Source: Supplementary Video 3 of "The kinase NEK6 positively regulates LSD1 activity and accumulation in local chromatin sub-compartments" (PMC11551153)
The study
The authors ask how NEK6 and LSD1 are related in cells, and examine the physical behaviour of the N-terminal intrinsically disordered region (IDR) of LSD1, both as purified protein and in cells.

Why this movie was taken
It belongs to the first in vitro description of the wild-type LSD1 IDR. There are no cells. The IDR (amino acids 1-191) was fused to the fluorescent protein mVenus (IDR-mV), made in E. coli and purified. Droplets were induced with a crowding agent (PEG; 20% PEG-8000 in the droplet protocols) and lowered salt. The movie is a single-panel, greyscale bright-field view, so brightness reflects optical contrast and not mVenus fluorescence. It is one of three similar recordings. The file has 37 frames of 118 by 118 pixels; the frame interval, total duration and scale are not stated for this file, and the exact protein concentration is not given.

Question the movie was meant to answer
How do droplets of the purified LSD1 IDR behave over time, in number, position, size and shape?

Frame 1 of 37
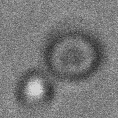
The purified N-terminal tail of LSD1 (residues 1-191, fused to mVenus) appears here as two separate droplets, a protein-rich phase suspended in a protein-poor, PEG-crowded solution. This disordered segment has no stable fold, so its chains can hold one another through many weak, short-lived contacts. PEG favours these contacts by excluding volume, and the benefit of lowering salt suggests that charge attraction contributes, probably between oppositely charged patches. With no cells, chromatin or NEK6 present, any behaviour comes from the fusion protein and its buffer.

The test is of material state. In a liquid, molecules rearrange and surface tension minimises area, so touching droplets should merge and relax into one sphere; a gel or solid aggregate would stick and keep its irregular outline.

At the start, both droplets have nearly round outlines, as expected if surface tension shapes them, though roundness alone does not prove fluidity. The larger lies beside a smaller one, and their dark rims meet with no open neck between the interiors, so they have not visibly fused. The smaller droplet's bright centre probably reflects lensing by dense protein at a different focal height, not more protein, so the two may overlap in projection without truly touching.

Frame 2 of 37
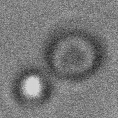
The two LSD1 IDR droplets remain separate, and the smaller one moves on its own: it slips sideways along its neighbour's flank, with the spacing between them hardly changed, while the larger droplet stays almost in place. A shift this small, in one step, is probably Brownian motion or weak flow. It argues against a rigid bond between the two, since droplets stuck together would tend to move as a unit. The larger droplet may move less because viscous drag rises with size, or because it rests on the glass.

The smaller droplet's bright centre stretches along one axis, with little broadening, and its dark rim sharpens while keeping roughly its diameter. It has therefore probably changed height relative to the focal plane, or moved during the exposure, rather than gained protein. No neck opens between the interiors, so this interval does not yet test fusion: a thin film of PEG solution may still separate the surfaces, or the droplets may lie at different heights.

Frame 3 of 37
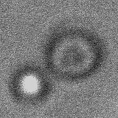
The smaller LSD1 IDR droplet takes another small step while its larger neighbour holds its place, so the two still move independently and have not fused. Like the step before, this one runs mostly sideways, around the larger droplet's edge, and the gap between them hardly changes. That fits random Brownian jostling, though weak adhesion that lets the surfaces slide past each other would look similar. Two steps cannot separate these.

The smaller droplet's bright centre, stretched in the previous frame, is now shorter and rounder, while its rim keeps about the same diameter. The stretch was therefore passing, probably from a wobble in height or movement during the exposure, and not a lasting change in shape or protein content. The larger droplet remains slightly oval. With no neck or merging outline, the surfaces have probably not made the contact needed to coalesce, so the droplets' fluidity is still untested.

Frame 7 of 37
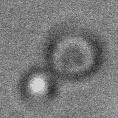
The small LSD1 IDR droplet jostles back and forth, then takes a distinctly larger step toward its neighbour, bringing the pair closer than at any point so far. The early moves reverse direction, which fits Brownian motion better than steady flow or a continuous pull. The final approach may simply be a larger random step. Depletion attraction from PEG could help once surfaces are very close, but a single step cannot show that.

The facing dark rims now overlap, yet the two interiors remain distinct and the larger droplet barely moves or changes shape. The droplets have therefore not visibly coalesced. A thin film of solution probably still separates them and must drain and rupture before their proteins can mix, unless they only overlap at different heights. The small droplet's bright centre contracts during the approach, probably because it changed height; lost protein is a less likely explanation for so abrupt a change.

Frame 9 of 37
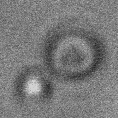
The smaller LSD1 IDR droplet backs away from its neighbour, so the close approach ends without fusion. It retreats in two steps pointing different ways, first along the larger droplet's flank and outward, then sideways, while the larger droplet holds its place. Changing direction fits Brownian motion better than steady repulsion or flow, though two steps are few.

The separation shows that the approach did not bind the pair irreversibly: any depletion attraction from PEG was too weak or too short-ranged to hold them. Most likely the film of solution between them never thinned enough to rupture, or they passed at different heights. Neither droplet is left with a tail or a dent, which argues against a sticky bridge having formed. The missed merger does not mark the protein as solid, because even liquid droplets must break that film first. The small droplet's centre also dims, probably from a further change in height.

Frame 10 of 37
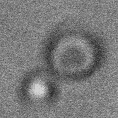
The smaller LSD1 IDR droplet turns back toward its neighbour, so its retreat was neither sustained repulsion nor steady drift. Most of this step runs around the larger droplet's flank and only a little of it closes the gap, while the larger droplet holds its place. Another change of heading strengthens the case for Brownian motion. Sliding along the flank would also fit a weak attraction that holds the droplet near without fixing its position, but the earlier retreat shows that any such hold is loose, and so few steps cannot settle it.

The facing rims again blur together, yet a dark band still divides the two interiors and neither outline is drawn toward the other. The proteins have therefore not visibly begun to mix, probably because solution still separates the surfaces or the droplets lie at different heights. Both keep about the same size, with no sign of protein passing from the small droplet to the large one.

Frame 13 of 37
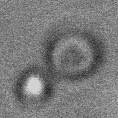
The smaller LSD1 IDR droplet makes another brief approach and comes away again without fusing. It first edges slightly outward, next moves in and around the larger droplet's flank to almost the closest spacing so far, then continues around the flank while backing off. The centre-to-centre distance ends almost where it began only because the inward and outward moves cancel. That reversal fits Brownian motion and gives no particular sign of a hold at fixed spacing, though depletion attraction from PEG could still act when the surfaces nearly touch. Either way, the droplets are not rigidly bonded at one spot.

The small droplet's bright centre brightens and enlarges, most of all in the first step, while its rim sharpens at about the same diameter. It has probably settled at a different height, since a rapid gain of protein should have enlarged the rim as well. The dark band between the interiors persists and no neck forms, so coalescence has not visibly begun. Lingering this close gives the intervening film more opportunity to drain, if the droplets are at the same height.

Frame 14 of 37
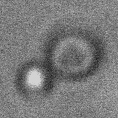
The smaller LSD1 IDR droplet makes another large step, partly around its neighbour's flank and partly inward, shortening the centre-to-centre distance by roughly a tenth while the larger droplet holds its place. The pair is now closer than at any earlier point, straight after backing off. Random Brownian motion explains an inward step of this size well, and depletion attraction from PEG would matter only once the surfaces are almost touching.

The facing rims now blend into one broad, dark band, probably because their optical edges overlap. This band still divides the two interiors, and neither droplet stretches toward the other, so no protein bridge has visibly formed. The small droplet's centre stays about as bright and compact as before, suggesting that its height changed little during this move. Whether the pair now shares the same height, and so could drain the film between them, remains unclear.

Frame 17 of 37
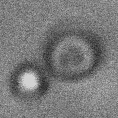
The smaller LSD1 IDR droplet leaves its neighbour again, so the closest approach so far also ends without fusion. It first slips along the larger droplet's flank at almost constant spacing, then edges outward and takes its largest step mostly away, fully undoing the distance gained by the last inward move. The larger droplet stays in place. A sideways move followed by retreat fits Brownian motion, and yet another escape further weakens the idea of a lasting hold by PEG depletion attraction.

The broad dark band thins as the droplets part, and the small droplet's rim again reads as a nearly complete ring. This supports the earlier reading of overlapping optical edges rather than a protein bridge, since no strand or tail is drawn out. Its bright centre widens and rounds while the rim keeps about the same diameter, probably because its height changed. Without coalescence, fluidity remains untested.

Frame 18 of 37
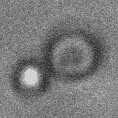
The smaller LSD1 IDR droplet turns back toward its neighbour straight after retreating, moving about as much around the larger droplet's flank as inward, while the larger one stays almost in place. The centre-to-centre distance shrinks by only about one-twentieth, so the pair is not yet at its closest. An immediate reversal is what Brownian motion predicts. Repeated returns could also reflect a weak, short-ranged attraction, but two droplets that start as near neighbours will often meet again by chance.

The facing rims darken into a shared band again, as they did in earlier approaches that ended in separation, so this is probably optical overlap rather than protein bridging. The interiors stay divided, and no neck joins them. The small droplet's bright centre narrows and becomes slightly oval while its rim keeps about the same diameter, which again suggests a height change or movement during exposure. Coalescence has still not visibly begun.

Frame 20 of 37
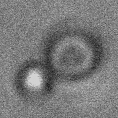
The smaller LSD1 IDR droplet moves closer to its neighbour, then slides around its flank, and the pair still does not fuse. The first step is mostly inward and shortens the centre-to-centre distance by about one-twentieth. The second, larger step runs almost entirely sideways and leaves that distance almost unchanged, while the larger droplet stays nearly in place. Brownian motion accounts for both steps. Sideways motion at close range is also what a weak PEG depletion attraction would allow, but the earlier escapes show that any such hold is loose.

The dark band between the interiors persists and neither outline is drawn toward the other, so no protein bridge has visibly formed. The small droplet's bright centre rounds up, then tapers slightly on one side, while its rim keeps about the same diameter. This is probably a change in height or movement during exposure, not deformation of the droplet. The intervening film, if the two share a height, has apparently not ruptured.

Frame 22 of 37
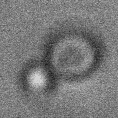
The smaller LSD1 IDR droplet presses closer to its neighbour than at any earlier point, with a clear inward step followed by a much smaller one, and the pair still does not fuse. Together these shorten the centre-to-centre distance by somewhat under a tenth, while the larger droplet holds its place. Two inward moves in a row are within reach of Brownian motion, and the smaller second step gives no sign of an accelerating pull. PEG depletion attraction could still help if the surfaces are now almost touching.

The dark band between the interiors remains unbroken, so no protein bridge has visibly opened. The small droplet's centre stays bright through the first step, then dims and its bright area shrinks by about a quarter, while its rim keeps about the same diameter. It has probably changed height again; protein draining into the neighbour would need a connection, and none is visible. Such a vertical move could bring the two surfaces level or slide them past each other, and this view cannot tell which.

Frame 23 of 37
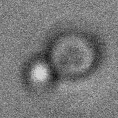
The smaller LSD1 IDR droplet makes a third inward step in a row, shortening the centre-to-centre distance by about another tenth, while some of its motion still carries it around its neighbour's flank. The larger droplet stays almost in place. This step outpaces the last one, so the earlier lack of acceleration no longer counts against a pull. PEG depletion attraction between nearly touching surfaces becomes somewhat more plausible, though Brownian motion can still produce three such steps.

The facing rims now overlap more deeply, darkest at the two ends of the contact zone, where their outlines cross. The larger droplet's interior edge fades beside the small one, which could be optical overlap or an early flattening of its surface. A dark band still separates the interiors, so coalescence is not yet visible. The small droplet's centre turns somewhat brighter in this single step with hardly any change in extent, probably from a height change rather than protein gain.

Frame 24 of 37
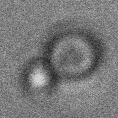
The smaller LSD1 IDR droplet backs off from its deepest approach so far, so three inward steps in a row did not end in capture or fusion. It moves about as much around its neighbour's flank as outward, undoing most of the last inward step, while the larger droplet stays almost in place. This reversal weakens the case for a growing pull between the surfaces and again favours Brownian motion, with at most a loose depletion attraction from PEG.

The larger droplet's interior edge beside the small one is clear again and its outline looks rounder. The fading noted in the last frame was therefore probably optical overlap. A slight flattening that surface tension quickly reversed remains possible, but was never clearly seen. An unbroken dark band divides the interiors and no strand is drawn out, so no protein bridge visibly formed. The small droplet's centre softens and dims slightly, probably from another height change.

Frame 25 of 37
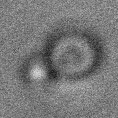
The smaller LSD1 IDR droplet stops retreating and slides back around its neighbour's flank, retracing most of the sideways part of its last move, with a smaller inward part that shortens the centre-to-centre distance by about one-twentieth. The larger droplet stays almost in place. Reversing along the flank suits a loosely held droplet free to slip over its neighbour's surface, but Brownian motion explains it equally well.

The small droplet's bright centre shrinks and dims to its faintest yet, continuing a decline over the last few frames, and its rim fades on the side away from the neighbour. It has therefore probably been changing height, either coming level with its neighbour or starting to leave focus. Protein loss is unlikely, since the rim's diameter has not clearly shrunk and the larger droplet has not visibly grown. The dark patch at one end of the contact zone probably marks where the two outlines cross, and the larger rim beside it looks fainter, perhaps from the same overlap. A dark band still divides the interiors, so coalescence has not visibly begun.

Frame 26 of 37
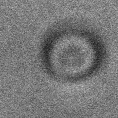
The two LSD1 IDR droplets have very probably coalesced: the smaller one disappears within a single frame interval, leaving one nearly round droplet in its neighbour's place. The film of PEG solution probably ruptured, letting the two protein phases join while surface tension pulled the small droplet's contents into the larger one. The survivor is about 6% wider, a modest gain as expected, since a much smaller droplet adds little to the diameter. Escape out of focus is the main alternative, because the small droplet's centre had been fading beforehand. Its loss from close contact, with no blurred remnant and a suddenly wider survivor, favours fusion.

No neck or elongated intermediate was caught, so merging and most of the rounding finished between frames. This is the first strong evidence here of liquid-like behaviour, since a solid aggregate should have kept a bump. The rim is thin where the small droplet sat, but it was already faint just beside that spot before the loss, so uneven optical contrast is more likely than incomplete relaxation. The dark patch and shrinking centre in the previous frame, read as overlap and a height change, may have been early contact.

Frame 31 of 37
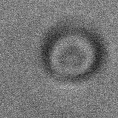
The merged LSD1 IDR droplet now simply persists as one nearly round body, with no measurable growth, budding or splitting. A single sphere is the low-energy state, so surface tension has little left to do once the two protein phases have joined. The small droplet does not reappear over these five intervals. It had stayed visible through its earlier height changes, so this strengthens fusion over escape from focus, though its fading just before the loss means a lasting departure in height cannot be fully excluded.

The faint gap in the rim facing the small droplet's former position neither fills in nor widens in any lasting way. Shape relaxation should have progressed by now, so the persistent gap supports uneven optical contrast around the edge. The survivor barely moves, as before, probably because of its size or contact with the glass.

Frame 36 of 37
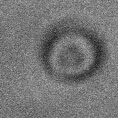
The merged LSD1 IDR droplet stays a single, nearly round body, with no budding, splitting or clear growth. It only jitters by small amounts in varying directions, as expected from weak Brownian motion in a large droplet, perhaps with some hold from the glass. The small droplet has now been absent for ten intervals, which further favours fusion over a passing move out of focus, although a lasting one is still not excluded.

The rim gap facing the small droplet's former position fills slightly late in this interval and is faint again by its end, which is noise or a height effect and not late shape relaxation. The thin bright fringe just outside that side also fades and the centre darkens slightly while the width holds, which suggests a small height change, not redistributed protein. The stable shape fits a relaxed liquid, but a round gel would look the same, so the evidence for fluidity still rests on the one rapid merger.

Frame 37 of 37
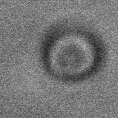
The merged LSD1 IDR droplet ends the recording essentially unchanged, as one nearly round body with the same width and almost the same position, and no small droplet has returned. The rim facing the lost droplet's former place looks a little more continuous again. Because this faint gap has come and gone since the merger, it probably reflects noise or slight height changes, not continuing shape relaxation.

Over the whole movie, two droplets became one: the small droplet wandered, approached and escaped several times, then vanished at close contact within one interval. The likely reading is that random encounters were frequent, while rupture of the solution film between the surfaces was the rare step, followed by fast rounding under surface tension. That supports liquid-like behaviour of the IDR fusion protein in PEG. It remains a single merger with no neck captured, and without a time or size scale, viscosity and surface tension cannot be estimated.

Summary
The disordered N-terminal tail of LSD1, fused to mVenus, separates from PEG-crowded solution into dense droplets, probably held by many weak contacts between chains; other work shows that charge in its acidic patch tunes this condensation (PMC12612597). At frame 1 two nearly round droplets lie side by side. Through frame 25 the smaller one jitters and slides around its neighbour's flank, while the larger barely moves. It approaches closely and backs off several times (frames 7–9, 12–13, 14–17 and 23–24), so meeting in projection did not bind the pair. The later approaches come closer, and centre-to-centre spacing falls by about a fifth overall. Random Brownian motion can explain these moves; depletion attraction from PEG may help at very short range. The small droplet's bright centre also fades from about frame 21, probably from a change in height. By frame 25 it lies close against its neighbour, and at frame 26 it is gone, leaving one nearly round droplet about 6% wider. The intervening film of solution probably ruptured, and surface tension then rounded the joined protein phase within one interval. That single droplet persists to frame 37 without budding or splitting. The frame interval is unknown, so these steps cannot be given in seconds.

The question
Partly. Number falls from two to one between frames 25 and 26 and stays at one through frame 37. The small droplet changes position repeatedly (compare frames 1, 10, 18 and 25), while the larger stays nearly fixed. Both keep about the same size before the loss, and the survivor is only slightly wider afterwards. Shapes stay close to round throughout. Together this favours coalescence of liquid-like droplets. The two sibling recordings (Supplementary Videos 1 and 2) agree: in each, a bright-centred droplet overlaps a neighbour in projection, then a single, rounder and clearly wider droplet remains one frame later. This movie alone is not decisive: no neck or elongated intermediate was captured, the small droplet was fading before it vanished so a lasting escape from focus is not excluded, and it is one event without scales. It cannot give viscosity, surface tension or molecular exchange.

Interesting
1. Close encounters outnumber fusions. Film drainage or surface charge may slow coalescence, or the droplets may have passed at different heights; the overlaps in the sibling recordings make the height reading plausible. Moderately sure of the pattern, unsure of the cause. Test: fast three-dimensional imaging or optical tweezers that press droplets together at several salt and PEG levels.

2. The merged droplet widens only slightly. From the rims, the small droplet held very roughly 30% of the larger one's volume, so conserved volume predicts about 9% more diameter; the measured gain is about 6%, and rim diameters of droplets at different heights are uncertain. This is compatible with fusion but moderate evidence at best. Test: measure volume and total mVenus fluorescence before and after merging, in confocal stacks.

3. The larger droplet hardly moves and the small one lingers near it. The larger may wet the glass, and a loose attraction may retain the small one; low confidence, since drag and chance also fit. Over longer intervals the small droplet spreads somewhat less than a free walker would on average, but a track this short does not exclude free diffusion. Test: compare passivated glass, and track many pairs against a Brownian model, varying PEG.

